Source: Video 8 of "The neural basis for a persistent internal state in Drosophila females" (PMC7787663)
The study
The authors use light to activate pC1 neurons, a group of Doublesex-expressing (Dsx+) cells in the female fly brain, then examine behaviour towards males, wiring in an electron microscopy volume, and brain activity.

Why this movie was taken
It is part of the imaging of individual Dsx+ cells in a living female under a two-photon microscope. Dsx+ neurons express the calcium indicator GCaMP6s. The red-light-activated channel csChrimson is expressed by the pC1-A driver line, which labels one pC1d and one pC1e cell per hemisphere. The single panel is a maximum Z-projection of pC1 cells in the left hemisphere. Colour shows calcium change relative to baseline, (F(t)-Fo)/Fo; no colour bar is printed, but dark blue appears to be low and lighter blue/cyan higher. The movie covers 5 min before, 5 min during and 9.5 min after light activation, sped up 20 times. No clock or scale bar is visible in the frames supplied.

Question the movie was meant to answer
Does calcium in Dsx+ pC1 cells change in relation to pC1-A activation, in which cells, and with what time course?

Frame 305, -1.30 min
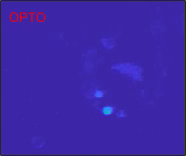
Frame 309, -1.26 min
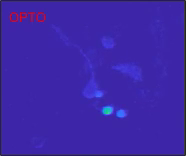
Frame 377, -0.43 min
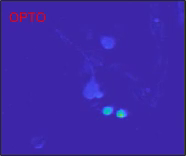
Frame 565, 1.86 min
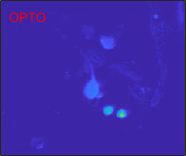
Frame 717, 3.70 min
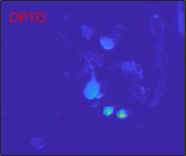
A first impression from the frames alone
Two neighbouring, equally strong sites have different onset and offset kinetics. Seen: the site nearer the teardrop soma rises at once. Its neighbour starts about two seconds later and becomes as strong, yet loses half its signal in about 20 s of darkness, against about 100 s for the first. Inference: if they are pC1d and pC1e, the two types differ in calcium handling or recurrent support. Alternatively, the later site is a strongly recruited follower that needs continuing input.

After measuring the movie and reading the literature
Neighbouring fly neurons switch off at different speeds
In one female fly, one pair of neighbouring spots in the pC1 area reach similar displayed brightness during red light, but one is on within seconds and stays half-on for about 100 s of darkness while the other takes about 20 s to fill and halves in about 20 s; the cause is untested.

Female flies carry a few pC1 neurons that drive minutes-long social behaviour. Here light activates two per hemisphere while calcium is watched in Doublesex cells. Four tests that a mechanism would need cannot be run: opsin identity, synaptic block, depth-motion control and repetition in other flies. Everything below is one pair of spots, one fly, one light period.

The difference itself is real in this movie. The spot nearer the teardrop (S1) reaches half its early plateau in 0.8 s and 90% in under 3 s; its neighbour (S2) needs about 6.5 s and 19 s. In darkness S1 halves in about 104 s and S2 in about 20 s, and this is unchanged by drift correction and by twelve shifted regions. Two corrections apply. A frame is 0.67 s if the light lasted the stated 5 min. And S2's '2 s later' start is not resolved: fitted starts differ by about 1 s, below the 2 s sampling, so the clear fact is a slower rise. S1 also rests on a shelf from about 40 to 80 s.

The cause is untested. A difference in drive or sensitivity would make one cell first on and last off, and one saturating curve relates S1 to S2 with R2 0.956. But unrelated simulated kinetics reach 0.74-0.93 with the same curve, and the real data loop around it. The teardrop and top profile start later than S1 yet outlast it, so first-on/last-off is not a rule here. I therefore favour a drive or sensitivity difference only at about 0.45.

The proposed pC1d/pC1e pairing is not established. Only two of five measured profiles turn on within one kept frame, S1 and a small knob beside the teardrop, which would suit the two driver-labelled cells and make S2 a recruited follower. But the marker channel is absent and the knob overlaps the teardrop.

In-plane motion is unlikely: over 3 px would be needed to halve S2, whereas registered drift changes by 0.14 px in that time. S2's shape does change as it fades, so depth motion remains possible. The other imaging movie cannot serve as a replicate.

The paper already says some pC1 cells decay faster than others and plots two; its clipped heat map hides onset. A later study reports pC1d decay of about 20 s and no persistent activity in pC1d. What remains new is the onset contrast in a single pair: a modest new case of known heterogeneity.

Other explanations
1. S1 and S2 are pC1d and pC1e with different calcium handling or recurrent support: about 0.25. For: both strong and adjacent; a later study gives pC1d tau 19.6 s after direct 30 s stimulation, same order as S2's 32 s; simulation shows the S1-S2 curve does not exclude this. Against: the knob shares S1's prompt onset better than S2 does, though it overlaps the teardrop.
2. GCaMP6s saturation in S1 alone: about 0.15, overlapping with the sensitivity account. Against: S1 sags and recovers during light (0.41, 0.34, 0.43) and falls in steps with a flat shelf.
3. Motion or scan timing: about 0.07 for the offset difference, 0.2 for the ~1 s start lag. Against: drift correction leaves 104 s and 20 s unchanged and the needed shift is over 3 px. For: S2's shape changes as it fades, late crescents show F0 misregistration, and the Dsx scan rate is not in the Methods text I could read.
4. Bleed-through or codec: under 0.03. Background stays flat and the differences span tens of frames; large frame changes at 502, 754, 1003, 1252, 1504 fit 250-frame keyframes.
5. Two profiles of one cell: about 0.05. Both round and soma-like, no visible link, different time courses.

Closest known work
Nearest: PMC7787663 (opened), the source: same experiment, already reports faster- and slower-decaying pC1 cells. Left as new: only that, in one pair, the slower-rising neighbour is also the faster-decaying one, and that S1's decay has a shelf.
PMC12296262 (opened in part): pC1d tau 19.64 s when stimulated directly, 5.71 s when aIPg is stimulated; no persistent activity in pC1d or aIPg; pC1d+e co-activation gives behavioural persistence. Same circuit; population averages with subtype drivers; no pC1e imaging in passages read.
PMC7787668 (opened in part): pC1d but not pC1e drives aggression; no calcium comparison found in passages read.
PMC4749567 (search hit only, not opened): P1 persistent state in males.

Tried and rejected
Supplied clock (rejected from OPTO length). In-plane drift as cause of the offset difference. Colour clipping. Single exponential for S1 (poor: tau 309 s, negative baseline). True 2 s latency (not resolved). My own use of the single S1-S2 curve as strong evidence for a gain difference: downgraded, since simulated unrelated kinetics reach R2 0.74-0.93. First-on/last-off as a general rule: fails for teardrop and top against S1. The onset column printed in a check is invalid (a threshold error in that script) and is not used; onset comes from checks. Video 8 update rate: no held frames at 2 s spacing, but a 6 s modulation could be codec or scan; interpolation not excluded. Video 7 as replicate: field mean jumps 0.027 to 0.098 at light onset. Knob after light-off: merges with teardrop, half-time changes from 334 s to >570 s with drift correction.

